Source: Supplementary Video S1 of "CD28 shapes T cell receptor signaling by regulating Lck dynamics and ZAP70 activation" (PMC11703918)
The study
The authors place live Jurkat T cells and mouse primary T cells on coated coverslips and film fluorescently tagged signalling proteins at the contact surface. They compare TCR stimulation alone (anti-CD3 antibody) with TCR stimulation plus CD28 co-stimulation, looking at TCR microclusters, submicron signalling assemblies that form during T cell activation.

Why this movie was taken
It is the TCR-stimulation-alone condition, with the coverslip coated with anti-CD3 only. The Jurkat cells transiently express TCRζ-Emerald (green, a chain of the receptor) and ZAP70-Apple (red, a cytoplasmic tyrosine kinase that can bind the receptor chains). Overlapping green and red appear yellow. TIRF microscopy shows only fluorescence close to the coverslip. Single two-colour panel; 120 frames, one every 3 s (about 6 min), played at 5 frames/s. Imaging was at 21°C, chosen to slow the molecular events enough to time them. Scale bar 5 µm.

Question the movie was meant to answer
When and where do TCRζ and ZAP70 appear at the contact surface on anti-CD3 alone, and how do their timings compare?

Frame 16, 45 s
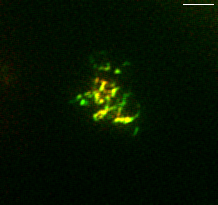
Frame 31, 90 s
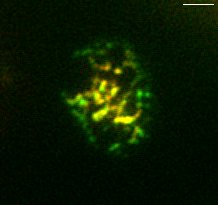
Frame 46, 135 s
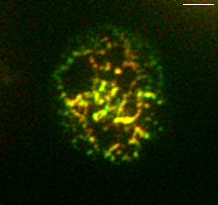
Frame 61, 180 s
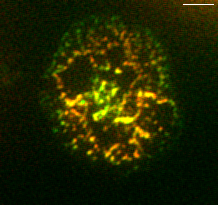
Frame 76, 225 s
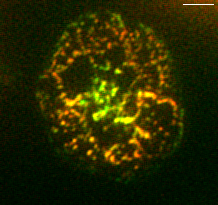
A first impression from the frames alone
Single immobile receptor contacts go through a complete ZAP70 load-and-fade cycle in about 4-5 min. Seen: the isolated spot appears by about 18 s holding mainly TCRζ. It holds both proteins by about 60 s, is ZAP70-rich around 90-135 s, then shifts back and is TCRζ-dominated by about 264-357 s, without moving. The curved strand does the same, with receptor near 45-60 s, ZAP70-rich near 90-135 s and a clear shift back by about 240-264 s. The isolated spot stands apart from neighbours, so lateral mixing of contacts cannot easily explain its cycle. Known: ZAP70 docks on doubly phosphorylated ITAMs through its tandem SH2 domains, so occupancy needs continued phosphorylation. Inference: each contact runs a local timer (Lck phosphorylation, then dephosphorylation, ZAP70 release or ubiquitin-linked removal) while fixed antibody pins the receptor. The background asks about appearance times and does not mention this loss phase. Apple bleaching at contacts with little kinase exchange is the main rival.

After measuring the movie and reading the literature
Fixed receptor contacts partly lose ZAP70 with age
In the one T cell filmed on anti-CD3 alone, 55 of 63 measurable early-born contacts gained the kinase ZAP70 and then lost more than a fifth of it while the receptor stayed in place; whether this is real release or bleaching of the dye is untested.

First, the limits. This is one cell per condition, and no bleaching control, FRAP or phospho-stain exists in these files. The fade is seen; its cause is not tested.

When a Jurkat cell settles on anti-CD3, contacts form first in the middle and then outward. The antibody holds receptors still, so each contact can be followed from birth. The first reader noticed two contacts that gained ZAP70 and later turned green again.

The pixels support this. The isolated spot stays within about a pixel. In an unsaturated ring around it ZAP70 rises to 126 and falls to 63 units while TCRζ stays at 85-96. The curved strand behaves alike. The cycle is partial, and common: among contacts born before 135 s, ZAP70 fell by more than a fifth in 55 of 63 and TCRζ in none. Comparing fixed ages, ZAP70 fell to 0.68 while TCRζ stayed at 1.04. Choosing contacts by early red or early green gave the same answer.

ZAP70 peaks about 110 s after a contact's own birth, and cohorts overlay by age. Between 210 and 270 s young contacts gained ZAP70 while those over two minutes old lost 0.5% per second. Later-born contacts reached a higher ZAP70/TCRζ ratio and haze did not fall, so exhaustion or bleaching of a shared pool is unlikely to be the main cause.

Several results go the other way. After the rise, age and clock time explain the main movie equally well, and age is nearly collinear with position. With CD28 the fade is weak (20 of 52; fixed-age ratio 0.96) and does not deepen with age. The paper's example contacts look flat or still rising. Its blots show pTCRζ-Y142 flat and pZAP70 rising to 300 s on anti-CD3, against the simplest dephosphorylation timer. Bleaching of bound ZAP70 would also follow contact age if exchange is slow at 21°C. Published bound lives of seconds argue against that, but temperature leaves it open.

The paper reports rise times only. Its example from apparently this same cell is a late-born contact plotted to about 285 s. The nearest work I opened, from the same laboratory, shows GRB2, GADS and SLP76 rising and leaving such contacts, with no ZAP70 decay in the passages read. Reviews describe ZAP70 lost as clusters move to the synapse centre; here nothing moves. I call it a new case of a known kind, in one cell, with bleaching unresolved. Varying exposures, or FRAP on young and old contacts, would decide it.

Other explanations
1. Local bleaching of bound, slowly exchanging ZAP70-Apple (about 30%).
For: follows contact age; red only; exposure and laser power not given in the Methods.
Against: the oldest Video2 contacts are flat for 200 s under the same nominal 120-frame protocol, power unknown. Published ZAP70 off-rate about 0.31 per s, which would renew the dye; but that paper cites older measurements with no unbinding over 100 s and suggests low temperature as a reason, and this movie is at 21°C. Plotted ZAP70-Apple contacts in primary cells are flat to about 350 s, but those are different cells and contacts.

2. Shared-pool bleaching, depletion or competition from newer contacts (about 12%).
For: summed contact red levels off near 10,000 units from about frame 81; an exponential shared loss looks identical after aligning by age.
Against: red/green rises with birth, haze holds. The differing rates at one clock time are partly just unfinished rise in young contacts.

3. Position rather than age (about 5%).
Late/peak red follows birth with distance controlled (partial r 0.63), and distance with birth controlled has the opposite sign (-0.32); weak because of collinearity.

4. Saturation, background, peak picking, contact selection, focus or drift (about 3%).
Rejected by the unsaturated ring, four backgrounds, fixed-age ratios and three other selections.

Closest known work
Nearest: PMC6336795 (opened passages), same laboratory, Jurkat, fixed anti-CD3, 21°C. GRB2, GADS, SLP76, NCK, VAV1 and PLCγ1 rise and then leave contacts, GRB2 falling as c-Cbl peaks. Same: rise and decay at fixed contacts. Differs: for ZAP70 only recruitment is described in the passages read. Its figures and movies were not viewed. Left as new: partial ZAP70 decline with age at contacts that keep TCRζ.

PMC7870797 (opened passages), review: disassembly phase and Cbl-driven ubiquitination including ZAP-70; no ZAP70 decay curve at fixed contacts seen.

PMC4923147 (opened passages), review: ZAP70 disappears as TCR clusters travel to the cSMAC. Same: kinase lost, receptor kept. Differs: here nothing moves.

PMC8892339 (opened): CD45 speeds ZAP70 unbinding; bound life is seconds. A mechanism, not an age-dependent fade.

PMC2173229 (Bunnell 2002): could not be opened, so early work on ZAP70 persistence at such contacts is unchecked.

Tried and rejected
- Selection on late green or one-sided peak picking as the cause: tested and rejected.
- Saturation and background choice: rejected. Drift and neighbour mixing: rejected for the spot.
- Shared bleaching as sole cause: disfavoured.
- Age versus clock by cross-validation: undecided in the main movie (0.55 versus 0.53); age better in Video2 (0.31 versus 0.10), a check.
- Age versus position: weak, collinear.
- A complete cycle: rejected, the fade is partial.
- Strong fade under CD28: not found (20/52, fixed-age ratio 0.96). There the late-born contacts lost green as well (0.82 for births at 180-240 s), so red loss at those contacts is not specific to ZAP70.

